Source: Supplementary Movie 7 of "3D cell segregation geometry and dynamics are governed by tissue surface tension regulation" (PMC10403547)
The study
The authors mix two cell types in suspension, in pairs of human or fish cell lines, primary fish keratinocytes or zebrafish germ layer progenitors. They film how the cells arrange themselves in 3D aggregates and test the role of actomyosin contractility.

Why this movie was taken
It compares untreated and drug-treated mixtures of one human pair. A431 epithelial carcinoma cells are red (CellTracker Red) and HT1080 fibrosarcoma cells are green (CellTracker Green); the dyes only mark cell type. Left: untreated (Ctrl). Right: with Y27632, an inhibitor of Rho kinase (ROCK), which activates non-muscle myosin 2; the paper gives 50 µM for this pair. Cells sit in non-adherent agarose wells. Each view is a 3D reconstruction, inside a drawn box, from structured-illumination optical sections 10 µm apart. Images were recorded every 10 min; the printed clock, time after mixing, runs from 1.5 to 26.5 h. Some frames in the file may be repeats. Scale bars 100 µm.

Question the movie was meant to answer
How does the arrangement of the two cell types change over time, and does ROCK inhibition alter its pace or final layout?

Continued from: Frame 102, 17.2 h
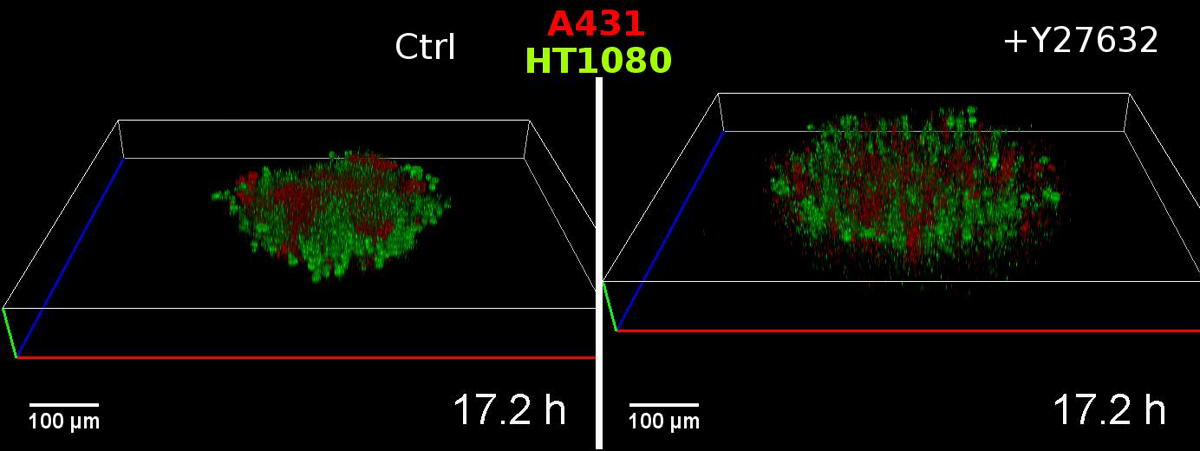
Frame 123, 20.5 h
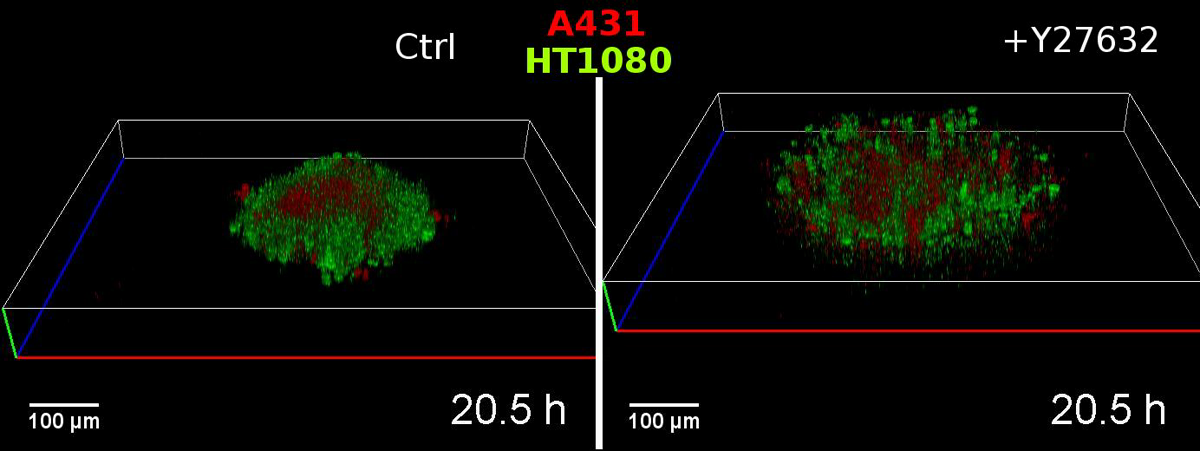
The control cells are now establishing the A431-inside, HT1080-outside layout by fusing separate A431 territories into one central domain. Between about 17.5 and 19.2 h the thick A431 band joins A431 cells from the rear, and the former front island fades into a diffuse arm of this domain. HT1080 cells meanwhile take over most of the rear margin and broaden along the front and sides. The share of A431 signal in the middle of the aggregate climbs from about a third to nearly half by 19.5 h. Strong A431 cohesion and cortical tension would probably shrink the mixed border this way, though covering of A431 cells by HT1080 cells could look similar. The pointed ends draw in and rim cells merge into a smoother outline. The last marked narrowing is over by about 18.8 h, at roughly two-thirds of the starting width, so the core forms as compaction ends. Small A431 groups still sit outside at both ends and the front, perhaps stragglers cut off by the HT1080 layer.

In Y27632, the outline stays broad with separate rim cells. Central A431 patches look briefly more continuous around 19.8–20.5 h, but A431 cells hold the same share of the middle as at 1.5 h and HT1080 cells hold slightly more. The treated cells are therefore keeping their starting bias, and do not yet show net inward sorting.

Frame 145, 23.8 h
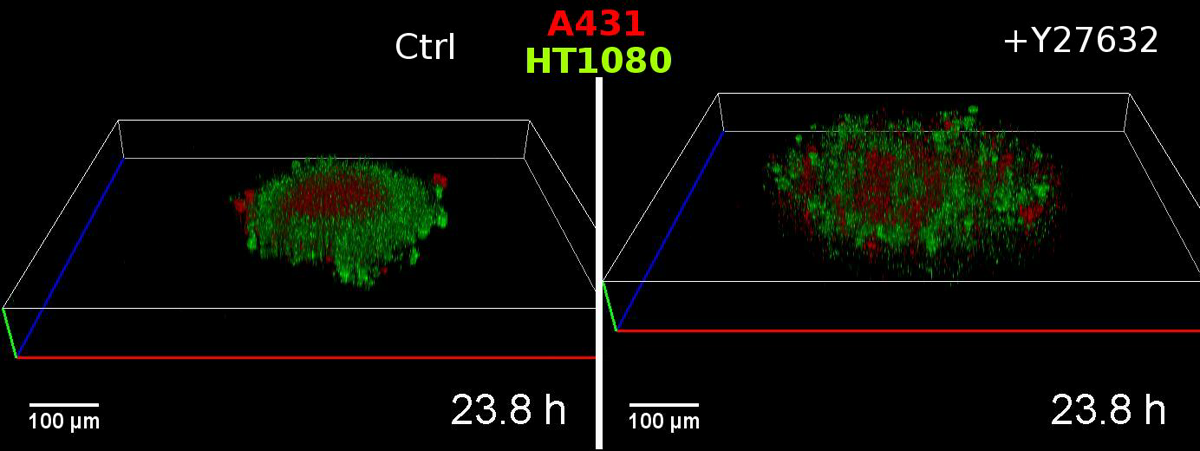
The control cells are now refining the A431-inside, HT1080-outside layout, with the A431 domain rounding into a single core. Its arm toward the front shortens between about 21.0 and 22.7 h, and HT1080 cells occupy that ground. By 23.2–23.8 h the core is a compact oval with a smoother border. High A431 cohesion and tension along the mixed border would probably pull such an arm in, though HT1080 cells covering it could look similar. The aggregate itself hardly narrows any more, so this is rearrangement inside a mass that has finished compacting. A431 clumps still cling outside both ends; with few contacts to the core, they probably cannot easily cross the HT1080 layer. Small HT1080 knobs also project from the rim after about 22 h, so the smoother outline I noted at 20.5 h did not last.

In Y27632, A431 patches are again broken up by HT1080 cells in the middle, and the brief central continuity I noted near 20 h has not lasted. HT1080 cells line more of the front, but A431 cells are no more central than at the start. A small A431 group on one rim, which began as about one cell already there at 1.5 h, has become a clump of several cells in the same place. Like cells can therefore accumulate locally with ROCK inhibited, by joining or dividing, while the aggregate neither compacts nor visibly builds a core.

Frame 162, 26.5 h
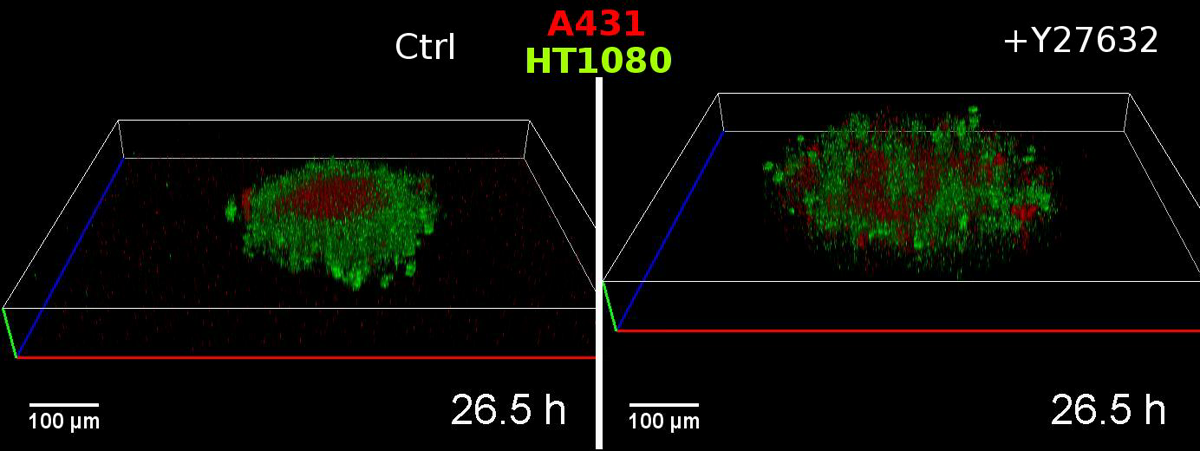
The control cells have reached a nearly steady layout, holding one A431 core inside a broad HT1080 layer. From 23.8 to 26.5 h the core keeps its oval shape and central place, its width varying by only about a tenth. Strong A431 cohesion, with tension along the mixed border, would probably hold it there.

Remodelling is now mostly at the rim. A431 clumps at one end gather into a single elongated group by 25.8 h, with an HT1080 knob outside it from 25.0 h; those at the opposite end and front are much less visible by 26.5 h, whether covered or absorbed. The specks scattered around the aggregate at 26.5 h are probably background signal, not shed cells.

In Y27632, A431 patches remain mostly central but interrupted by HT1080 cells, and the aggregate stays broad with a ragged rim, within a few per cent of its starting width. The A431 share of the middle is the same as at 1.5 h, while the HT1080 share has risen slightly. ROCK inhibition thus leaves sorting and compaction far from complete at 26.5 h. What resembles the control's layout is largely the bias present at the start, so this movie alone cannot show that the final arrangement would be the same.

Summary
A431 and HT1080 cells, with no foothold on agarose, rearrange by gripping and pulling on one another. At 1.5 h both mixtures are broad and intermingled, though the treated one already has more A431 cells centrally. Control cells first form small like-cell clumps that from about 5 to 11 h repeatedly round up, separate and rejoin, while the aggregate steadily shrinks. Like-cell patches enlarge for good from about 12 h, but A431 cells are then still no more central than HT1080 cells. Positioning comes late: from about 14.5 to 19.5 h A431 territories move or become covered inward and fuse, and HT1080 cells take over most of the margin. Compaction ends near 18.8 h, at about two-thirds of the starting width and half the projected area. The core rounds into an oval by 23.2–23.8 h and holds to 26.5 h. Strong A431 cohesion, through E-cadherin known from other work, and cortical myosin tension probably drive this, but neither is visible here. Treated cells keep a broad, ragged aggregate. Their central A431 bias neither grows nor reverses, and only small patches thicken.

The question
The movie answers partly. Control cells clearly go from intermingled (1.5 h) through patchy domains (11.2 and 14.5 h) to an A431 core within an HT1080 layer (26.5 h), with a few A431 cells still outside. A whole-field movie of what appears to be the same control aggregate shows the same late inward shift and little turning. ROCK inhibition clearly goes with much weaker remodelling: the treated aggregate shrinks by only a few per cent and at 26.5 h remains patchy. Its final layout is unresolved. A431 cells hold about 40% of their signal in the middle quarter from start to end, so their central place is the starting bias and not evidence of slow sorting; nor is there inversion. One aggregate per condition and partly hidden depths limit the inference, and pace can vary without drug: in another movie of this paper, with the dyes swapped and A431 cells carrying an inactive mutant protein, an A431 core took about 40 h. Longer, replicated movies from evenly mixed starts would be needed.

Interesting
1. Control cells compact and separate by type before either takes the inside; about 40% of the projected area is lost before A431 cells become the more central type. Pulling the mass together may be what brings A431 islands close enough to fuse. Sure of the order, unsure of the cause; add Y27632 at about 14 h, after domains form, and see whether the core still assembles.

2. A treated A431 group at one rim grows from about one cell at 1.5 h to several at 26.5 h without leaving its place, while the aggregate's width hardly changes. Local like-cell accumulation may need less ROCK activity than whole-aggregate compaction. Tentative, because division could do the same; track nuclei, with E-cadherin depletion as a comparison.

3. Control groups separate and are recaptured, as at 7.2–7.7 h and 10.3–11.2 h, and an A431 clump at that same end is still outside at 26.5 h, probably descended from the early one. Stragglers may simply never have joined, with the HT1080 layer later closing them out. Fairly sure of the late clump, less of its continuity; follow labelled single cells, or place A431 clumps onto finished aggregates and watch whether they enter.

